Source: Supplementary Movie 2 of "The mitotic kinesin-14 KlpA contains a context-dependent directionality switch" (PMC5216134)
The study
The authors purify KlpA, a mitotic kinesin-14 from the fungus Aspergillus nidulans, and use TIRF microscopy to test how it moves in several in vitro assays, including microtubule gliding.

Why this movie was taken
It is a control for the KlpA gliding assay, using a different motor, human conventional kinesin hKHC(1-560), carrying a C-terminal HaloTag and His-tag. There are no cells. Unlabelled motors are fixed to the coverslip, by the gliding protocol through an anti-His antibody, and microtubules lie on top of them in buffer with 1 mM ATP. Only the microtubules are visible: taxol-stabilised, labelled with TMR (red) and polarity-marked, with a bright plus end and a dim minus end. Motors fixed to glass push a microtubule in the direction opposite to their own walking. Single panel, one colour. One frame per second; the printed clock (min:sec) runs from 00:00 to 01:39. Scale bar 5 µm.

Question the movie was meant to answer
Do the microtubules move over this motor, and if so, how is each one's bright end placed relative to its direction of travel?

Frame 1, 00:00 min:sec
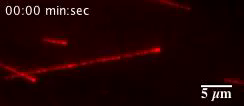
Human kinesin-1 should be fixed to the glass here by its C-terminal His-tag, which leaves its paired motor heads free to grip the microtubules lying above. This truncated dimer lacks the tail that autoinhibits the full-length motor. In other work, each head-over-head step uses one ATP and carries the motor about 8 nm toward the microtubule plus end. An anchored motor cannot travel, so its stepping should instead drive the filament minus end first. Taxol keeps the microtubules from shortening, so if both ends shift together, that would mean transport rather than growth or loss of tubulin. The assay therefore asks whether the bright plus end trails, giving a known plus-end-directed reference for KlpA.

At time zero, the microtubules lie along the surface, as expected if motors hold them there. One about 25 µm long has a clear bright plus end, and its dim minus end lies beyond a second filament that crosses it, whose visible tip is also bright. A microtubule of about 4 µm brightens toward one end, less distinctly. The two cut off by the field edges cannot yet be oriented with confidence. With 1 mM ATP the motors are probably already cycling, but a single frame cannot show movement; if they are, the long filament should move away from its bright end.

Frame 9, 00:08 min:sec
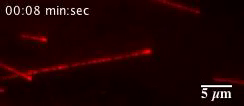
Surface-anchored kinesin-1 is driving microtubules minus end first. The short filament is the clearest case: its bright end is now distinct, and both ends shift about 3.3 µm with little change in length, so it is being transported rather than losing tubulin. The long filament slides about 1.4 µm away from its bright plus end, and the crossing filament backs along its own axis by only about 0.6 µm. Two microtubules extend further into the field, dim end leading, but their trailing ends remain outside.

The short filament creeps for about 4 s, then runs at roughly 0.6 µm/s, within the range known for kinesin-1 at high ATP, while the long one averages only about 0.2 µm/s. Kinesin-1 gliding speed normally depends little on filament length, so inactive motors or other surface attachments probably act as brakes, and the short filament may have broken free of one. Travel directions differ between filaments, which argues against flow or stage drift.

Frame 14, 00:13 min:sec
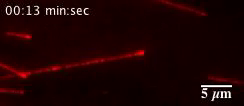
The anchored kinesin-1 motors keep sliding each microtubule minus end first. The short filament covers about 2.6 µm with its length unchanged and its bright plus end trailing, but its pace is not even: it holds about 0.6 µm/s until 00:11, then drops to about 0.4 µm/s. On the long filament, a bright patch within the lattice shifts about as far as the plus end (roughly 1.2 µm), so the whole polymer is moving rather than losing tubulin at its tip.

A microtubule that barely showed at the field edge enters at about 0.6 µm/s, dim end leading, nearly antiparallel to the short filament. Motors on the same glass therefore move filaments in opposite directions: each motor probably swivels to bind, and the filament's polarity sets the direction.

The long filament still averages only about 0.24 µm/s. The crossing filament speeds up to about 0.2 µm/s, drawing its plus end onto the long one without visibly bending it; the brighter junction is overlap. These persistent differences fit filament-specific drag, though its source is unseen. The short filament's slowing suggests that such drag can also return after a filament has run freely.

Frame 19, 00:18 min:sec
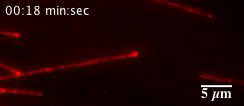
Surface-bound kinesin-1 continues to push every microtubule minus end first, and the entering filament below the crossing now strengthens the polarity reading. It glides about 3 µm at a steady 0.6 µm/s, dim end leading, and draws a brighter stretch into view behind it. That stretch is probably its plus-end region, though the actual end is still outside.

The short filament, bright end trailing, continues its slowing to about 0.25 µm/s near 00:15, then recovers to roughly 0.5 µm/s after its minus end has left the field; it averages about 0.33 µm/s. A dip that reverses within seconds fits a weak attachment that the working motors overcome. The long filament still manages only about 0.2 µm/s, while the two on the far side advance at roughly 0.15 and 0.3 µm/s. Since all share the same ATP supply, local differences in active motors or drag probably set these speeds.

The crossing filament withdraws its plus end about 0.8 µm along its own axis, so it now barely overlaps the long one. Neither visibly bends, so any contact between them is too weak to redirect the motor-driven sliding.

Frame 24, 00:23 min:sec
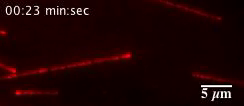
Kinesin-1 has now carried the whole entering microtubule into the field, confirming the earlier guess that its brighter stretch was the plus-end region. The bright end trails and the dim minus end leads. Once both are visible they advance together at about 0.45 µm/s, with the length constant near 7 µm, so this is transport of an intact polymer.

This filament also turns by about 5 degrees: its minus end veers off the old line and the lattice behind follows. Probably the unsupported leading tip fluctuates until it meets the next motor, which then sets the path.

The short filament, now showing little more than its plus end, leaves at nearly 0.5 µm/s, opposite to the entering one. The long filament holds about 0.2 µm/s, and the two on the far side move at roughly 0.2 and 0.3 µm/s, dim ends leading.

The crossing filament draws its plus end clear of the long one at about 0.2 µm/s, the same pace as when the two overlapped more. Neither filament deflects as they separate, so they were probably not firmly linked.

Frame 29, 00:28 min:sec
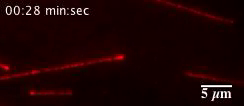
Kinesin-1 keeps transporting all the microtubules minus end first, and none stalls or reverses. The newly entered filament is the clearest: its bright plus end and dim minus end each advance about 2.3 µm, holding about 0.45 µm/s and a 7 µm length. It now runs straight, so after its slight turn the motors under the lattice are probably keeping it on the path its leading tip took.

The long filament's plus end and lattice patch again move together at about 0.2 to 0.25 µm/s. Filament length alone does not explain this slowness: a far-side microtubule with at least 12 µm in view speeds up to about 0.4 µm/s, dim end leading. Local drag or the mix of active and inactive motors remains the likelier cause.

The crossing filament, now clear of the long one, withdraws at about 0.25 µm/s. That is only slightly faster than during the overlap, so contact was probably not its main brake. The short filament has left the field.

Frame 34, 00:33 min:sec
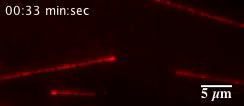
Kinesin-1 still drives every microtubule minus end first, and most, though not all, now glide faster. The recently entered filament gains most: both its ends advance about 3.5 µm, so its speed rises from 0.45 to roughly 0.7 µm/s, with length unchanged within measurement error and its bright plus end trailing. That plus end looks dimmer for about two seconds around 00:29 and then recovers, while the long filament's plus end does not dim; the tip may have briefly lifted from the surface, and its label was not lost.

The long filament's plus end and lattice patch still travel together, now at about 0.3 µm/s. The crossing filament also reaches about 0.3 µm/s as its plus end slides out of the field. On the far side, the upper microtubule leads its dim end out at an unchanged 0.4 µm/s, while the other rises only slightly, to about 0.3 µm/s.

A shared influence, such as slight warming of the motors, could quicken filaments of different direction and length together, but it should not have spared the upper one. Five seconds cannot separate it from chance release of several brakes. The persistent spread in speeds still favours filament-specific resistance.

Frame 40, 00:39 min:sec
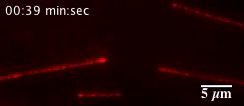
Kinesin-1 has now drawn the upper far-side microtubule's trailing tip into the field. That tip is brighter than the lattice ahead of it and follows at about 0.5 µm/s, so the minus-end-leading reading, based until now on its dim front, gains direct support. The fully visible lower filament holds about 0.7 µm/s: both ends advance roughly 4.2 µm at constant length, with the plus end, though fainter by 00:39, still trailing.

Its minus end first dips, then the whole filament swings a few degrees the other way, probably as the free leading tip is captured by successive motors off its axis.

The long filament falls back to about 0.24 µm/s while the other far-side microtubule quickens to nearly 0.5 µm/s. These opposite changes weaken the shared-warming idea and favour local drag or motor activity. That microtubule's front is brighter than its visible shaft and its rear is unseen, so the earlier "dim end leading" call for it should be treated as provisional.

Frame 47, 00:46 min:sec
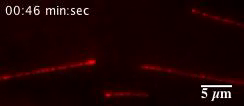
Kinesin-1 keeps all four microtubules gliding, but its drive on the lower filament weakens partway through. Both ends of that filament advance together at about 0.75 µm/s until 00:42, then fall to roughly 0.5 µm/s by 00:46, with its length steady near 7 µm. The other filaments show no matching slowdown: the long one holds about 0.25 µm/s, and those on the far side about 0.5 (upper) and 0.4 µm/s. Falling ATP or cooling would slow all of them, so the lower filament has probably met an inactive motor or other surface drag.

Its plus end is again distinctly bright and still trails, so the fainter look at 00:39 was not loss of the labelled end; the tip may have briefly lifted from the surface. The filament tilts a few degrees, then levels out, as if new motors keep redirecting its front.

Bright patches within the second far-side microtubule move with its leading end, confirming whole-polymer transport. Its rear remains outside, leaving its polarity unresolved.

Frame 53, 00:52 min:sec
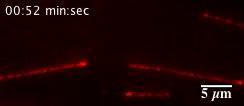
Kinesin-1 has now pulled the rear of the second far-side microtubule to the field edge, and this probably settles its polarity. A bright segment appears there at about 00:50 and follows the much dimmer front, so this filament also appears to glide minus end first. The brightness noted earlier near its front was probably uneven labelling along the lattice. The tip and the internal patches advance nearly together at about 0.3 µm/s, so a filament at least 18 µm long is moving as a whole.

The lower filament regains some speed, averaging about 0.55 µm/s, with both ends shifting about 3.4 µm and its plus end trailing. The resistance proposed at 00:46 was therefore brief or partial, as expected if working motors pull the filament past a weak attachment. It now runs straight beside the second far-side filament in nearly the opposite direction, which again rules out flow.

The long filament stays near 0.23 µm/s, while the upper one slows clearly, from 0.5 to about 0.3 µm/s, so speeds still vary independently.

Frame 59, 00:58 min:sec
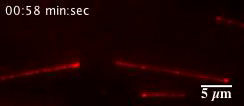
Kinesin-1 has brought the whole second far-side microtubule into view, turning its probable polarity into a direct reading: the distinct bright plus end trails and the dimmer minus end leads. Tip and internal patches each advance about 2.3 µm, averaging nearly 0.4 µm/s and about twice as fast in the second half as in the first. The length holds near 18.5 µm, so motors are carrying an intact polymer. Its lattice closely follows the path its front has taken, as expected if many motors along the filament restrict sideways motion; only the leading tip departs from this, turning by about 5 degrees from 00:56.

The lower filament, about 7 µm long, slips back to about 0.4 µm/s, plus end still trailing. It now matches the neighbour nearly three times its length gliding the other way, which fits kinesin-1's known weak dependence of gliding speed on length. The upper filament recovers to nearly 0.4 µm/s, but the long one manages only about 0.2 µm/s, so its persistent brake, probably inactive motors or other attachments, still seems to hold.

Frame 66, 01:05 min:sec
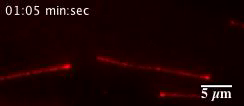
Kinesin-1 still drives all four microtubules minus end first, and it carries the 18.5 µm far-side filament further along the new course that its tip took from 00:56. The dim leading end stays turned by several degrees, leaving a gentle bend with the rear still on the old line. The motors gripping the lattice probably hold that shape while the free tip binds others off its axis. Plus end, minus end and internal patches all advance about 3 µm (0.43 µm/s), so bending has not measurably slowed or shortened it.

This filament travels in roughly the same direction as the long one, but about twice as fast, narrowing the gap between them. Its front crosses the track the long filament has vacated without slowing, so the long filament's brake, still limiting it to about 0.2 µm/s, probably lies under its remaining length or travels with it.

The lower filament keeps about 0.4 µm/s and the upper one, nearly out of the field, about 0.35 µm/s, bright plus ends trailing.

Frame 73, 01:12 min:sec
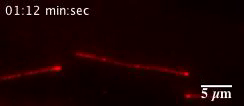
Kinesin-1 is now threading the 18.5 µm filament through the bend it made earlier. The bend stays almost fixed relative to the glass while the lattice slides through it: a bright patch that lay at the bend has moved ahead, and a second patch further back follows the path already marked out. Motors gripping along this stretch therefore probably hold the course, although they are unseen. The minus end has eased partway back toward its original heading, leaving a shallow S. Both ends and both patches advance about 3.5 µm (0.5 µm/s), so passing the bend costs neither speed nor length.

The lower filament quickens to about 0.6 µm/s, its bright plus end trailing, so its earlier slowing was again temporary. The upper filament's plus end leaves last, at about 0.4 µm/s. The long filament remains near 0.2 µm/s, even as its neighbour gains on it, which still favours a brake specific to that filament.

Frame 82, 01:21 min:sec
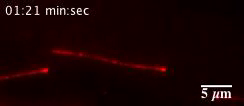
Kinesin-1 is still feeding the 18.5 µm filament along a track set by its front. The second internal patch has now passed through the bend, which stays nearly fixed on the glass, and the lattice occupies almost the same line as before. Both ends and both patches advance about 3.8 µm at a steady 0.42 µm/s, so transport continues without measurable shortening. The leading tip turns slightly again, keeping the shallow S, probably as it binds motors off its axis.

The lower filament, gliding the opposite way, holds about 0.65 µm/s with its bright plus end trailing until the scale label obscures it.

The long filament stays near 0.24 µm/s even though its plus end has now travelled roughly 18 µm since time zero. A single brake fixed near its starting plus end would have been left behind, so repeated weak attachments, or a property carried by the filament itself, seem likelier.

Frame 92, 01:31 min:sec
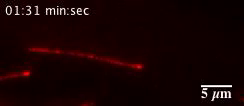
Kinesin-1 has now pulled nearly all of the 18.5 µm filament through its rear bend, so the shallow S has relaxed into a single gentle curve. The bright plus end has reached a point on the glass that the lattice already occupied at 01:21, and the middle still follows that same line. The curve therefore belongs to the track, probably held by the motors beneath it, and is not a permanent kink in the polymer. Both ends and both patches advance about 3.7 µm (nearly 0.4 µm/s), with no measurable shortening.

The long filament quickens slightly to about 0.3 µm/s, mostly after 01:26, while its faster neighbour draws level without touching it. Since its speed varies, intermittent weak attachments now look somewhat likelier than a constant brake carried by the filament.

The lower filament's bright plus end emerges past the scale label and reaches the field edge last, still trailing. Another microtubule grazes the near edge, but too little shows to orient it.

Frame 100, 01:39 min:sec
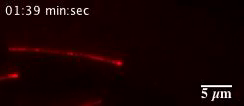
Kinesin-1 keeps pushing microtubules minus end first to the close. The 18.5 µm filament's bright plus end, dim minus end and both internal patches each advance about 3.3 µm (roughly 0.42 µm/s) at constant length. Its rear again follows the line its lattice had occupied, fitting motors that hold the track.

The long filament falls back to about 0.23 µm/s, bright end trailing, as its neighbour's front passes about 4 µm to one side. Its quickening was therefore brief, which fits intermittent weak attachments, although a resistance it carries is not excluded.

The microtubule grazing the near edge now enters at roughly 0.15 to 0.2 µm/s, heading the other way. Its leading tip lacks a bright cap, suggesting minus end first, but its rear is unseen.

Every filament with readable polarity trailed its bright end and none reversed, so the anchored motor is plus-end-directed. This validates the polarity reading as a reference for KlpA, without showing what KlpA does.

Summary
Kinesin-1 dimers fixed to glass cannot travel, so their ATP-driven steps push the microtubules overhead in the direction opposite to their own walking. The motors themselves are unseen. From 00:00 to 01:39 every microtubule glided, and none reversed. Fully visible filaments kept their length, and internal patches in the two longest moved with their ends, so taxol-stabilised polymers were transported rather than gaining or losing tubulin.

The short filament left by 00:28. The roughly 7 µm lower filament was fully in view by 00:23 and crossed the field at about 0.4 to 0.8 µm/s. The 25 µm filament's plus end moved about 23 µm at only 0.2 to 0.3 µm/s. An 18.5 µm filament, wholly visible from 00:58, glided at about 0.4 to 0.5 µm/s; its tip turned from about 00:56, and nearly all its length had threaded through that bend by 01:31. Opposite travel directions exclude flow or drift. Uneven speeds probably reflect inactive or resisting motors, or surface attachments.

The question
Yes, the microtubules move over this motor, and the bright plus end trails while the dim minus end leads. The movie answers this clearly. The lower filament shows it best, with both ends visible at 00:23 and 00:46 and its bright end still trailing at 01:05. The 18.5 µm filament shows the same at 01:05 and 01:39 while travelling nearly the opposite way. The long filament's plus end trails from 00:00 to 01:39; the short, crossing and upper filaments agree. The microtubule entering last cannot be oriented. The sample is small, about six readable filaments in one field, but consistent. The anchored kinesin is therefore plus-end-directed. This movie cannot give KlpA's direction; in the study's companion KlpA gliding movie the bright ends lead instead, the opposite polarity.

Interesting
1. Filament-specific speed. The long filament stayed at about half the 18.5 µm filament's speed for most of the movie, and still slower, at about three-quarters, as they drew level. The difference is clear; its cause is not. It could be intermittent attachments, inactive motors or a lattice property. Even active kinesin-1 motors sharing a microtubule can resist: in another gliding assay about one-third slowed it (PMC6904222). Varying motor density, adding known fractions of inactive motor and tracking many filaments would separate these.

2. Path memory. The 18.5 µm filament's bend stayed nearly fixed on the glass while its lattice slid through (01:05 to 01:31), each part passing within about 0.05 µm of the same line. Motors probably hold the course chosen by the leading tip, as modelled for other kinesin gliding assays (PMC8866476). I am confident of the pattern, less so of the mechanism. Labelled motors, or lower motor density, should show whether tip wandering increases as motor spacing grows.

3. Internal bright patches. These moved with the lattice in both the 25 and 18.5 µm filaments. They may be uneven labelling or end-to-end annealed segments, which could complicate polarity reading; this is speculative. Differently labelled microtubule batches, mixed before imaging, would reveal annealing.

